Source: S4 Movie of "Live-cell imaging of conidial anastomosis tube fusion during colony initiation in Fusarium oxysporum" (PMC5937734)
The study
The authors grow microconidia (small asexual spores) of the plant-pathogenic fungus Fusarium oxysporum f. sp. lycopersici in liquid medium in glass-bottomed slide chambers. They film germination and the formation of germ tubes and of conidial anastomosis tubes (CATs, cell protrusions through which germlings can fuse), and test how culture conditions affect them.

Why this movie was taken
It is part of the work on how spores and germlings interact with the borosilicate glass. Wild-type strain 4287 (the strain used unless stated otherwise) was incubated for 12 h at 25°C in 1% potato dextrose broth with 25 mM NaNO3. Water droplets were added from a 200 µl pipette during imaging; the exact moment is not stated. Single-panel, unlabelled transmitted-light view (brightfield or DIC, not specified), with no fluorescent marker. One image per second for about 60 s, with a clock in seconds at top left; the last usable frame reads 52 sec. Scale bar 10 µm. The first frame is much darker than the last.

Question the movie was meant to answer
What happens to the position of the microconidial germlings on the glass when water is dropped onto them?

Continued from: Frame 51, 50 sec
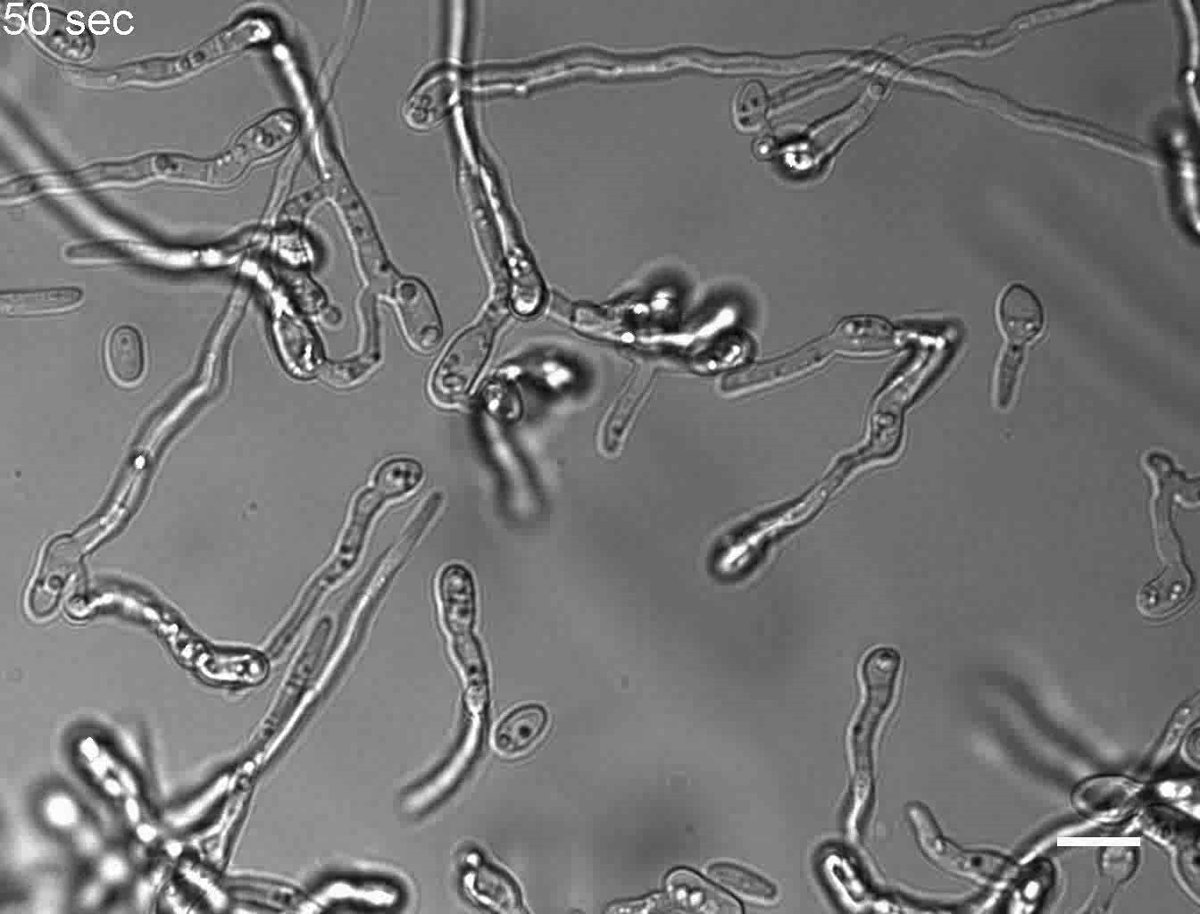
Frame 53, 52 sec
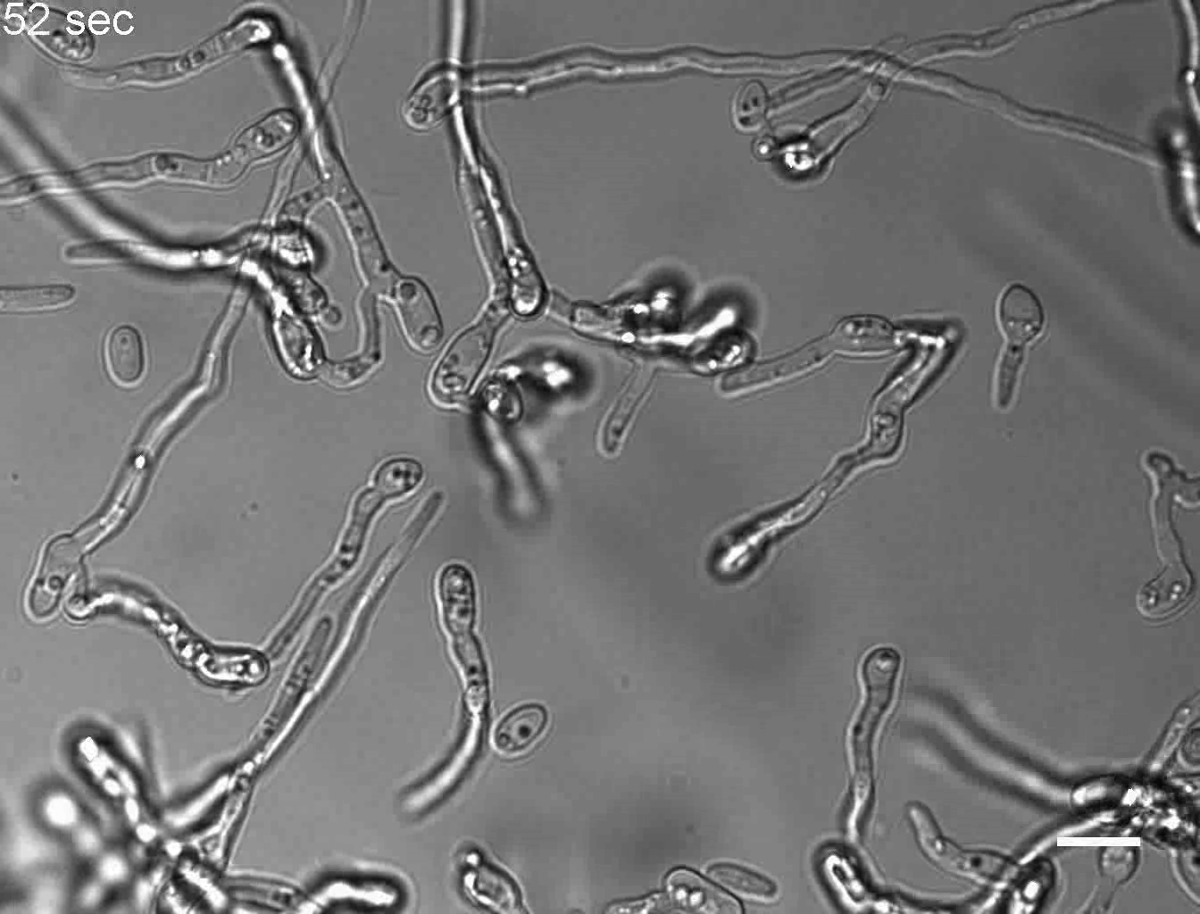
The raised hypha at the field's edge is being dragged along with its clump, fastest between 50 and 51 sec and then slowing. It advances about 5 µm in that second and about 3 µm in the next, until its far end lies close to the upright germling. The refractile material at its base moves the same way by roughly 4 to 5 µm over the two seconds, so the hypha is not simply swinging about a fixed base; the clump is probably sliding or rolling, loosely held or free.

The oval spore stays put as the hypha's base slides across it, so the two are probably at different heights and not firmly joined. The thin germling at the opposite edge, which had moved in the second pulse, slips back by about 1 µm, consistent with weak attachment.

The possible CAT contact, the flat germlings and the pivoting spore hold again. By this point, water has displaced mainly raised or weakly held cells, while most germlings touching the glass stay put, helped by adhesion and slow flow there.

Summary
Germlings of *Fusarium oxysporum* explore the glass by tip growth, and holding their place should help neighbours meet and fuse. Cells flat on the glass gain adhesion, probably through secreted glue, and sit where flow is slowest; raised hyphae meet faster flow and resist it with wall stiffness and any anchorage at their base.

From 0 to 34 sec the flat germlings stayed put. A raised branched hypha drifted about 3.5 µm by 8 sec, its trunk sliding too, and stayed displaced. Repeated dimming of the light moved no cells. Between 34 and 35 sec strong flow, presumably from a droplet, removed or rearranged raised hyphae and brought in others, which had mostly settled by 36 to 37 sec. A second pulse at 40 to 42 sec bent a raised cluster, which sprang most of the way back, and displaced newly arrived, weakly held cells. The colony was mostly quiet until about 49 sec; a raised hypha and its clump then moved more than 10 µm by 52 sec.

Throughout, most flat germlings, the possible CAT contact and their visible vacuoles stayed in place. All these displacements far outpace growth, so they are mechanical.

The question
The movie answers this partly, but its main result is clear: most germlings lying on the glass keep their positions when water arrives, while raised or weakly held cells move. Comparing 34 with 35 sec shows the same flat germlings in place to within about 0.1 µm, but the branched hypha and the long upright hypha at the field's edge displaced or gone; a new hypha lies beside the tapered tube by 36 sec. Frames 40 to 42 and 49 to 52 sec show further movement.

Adhesion is well supported but not isolated, because slow flow near glass also protects flat cells. The paper's film of germlings in the same medium without nitrate helps: there, with no water added, cells shift by a micrometre or two within a minute, relative to each other as well as together. In its film with nitrate they stay still, as the flat cells do here. Droplet impacts and shear are unseen and unmeasured, and unadhered cells were not given the same water challenge here.

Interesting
1. One ungerminated spore pivots beside the curved germling but never leaves it, while a lone ungerminated spore neither turns nor moves. The pivoting spore makes its largest turns, about 40° and 50°, in quiet liquid and hardly turns as the first pulse strikes, so Brownian motion about a small tether is the likeliest cause. Attachment may precede germination and vary from a small tether to broad contact. I am confident of the behaviour, less of the cause. Lectin staining for glue and stepped flow, with proteases, could test this.

2. A hypha that arrived at 35 sec and settled by 36 sec kept its tip nearly still during the 41 sec pulse, while its rear flexed and recovered. Tips may stick within seconds, or merely be sheltered; I am unsure. Laying hyphae on coated and uncoated glass, then pulling with optical tweezers or flow, would separate these.

3. The possible CAT contact survived both pulses. Wall fusion could strengthen it, but glass adhesion alone could explain it, so confidence is low. Cytoplasmic dye transfer and micromanipulation, compared with a fusion-deficient mutant, would test whether the pair is joined.

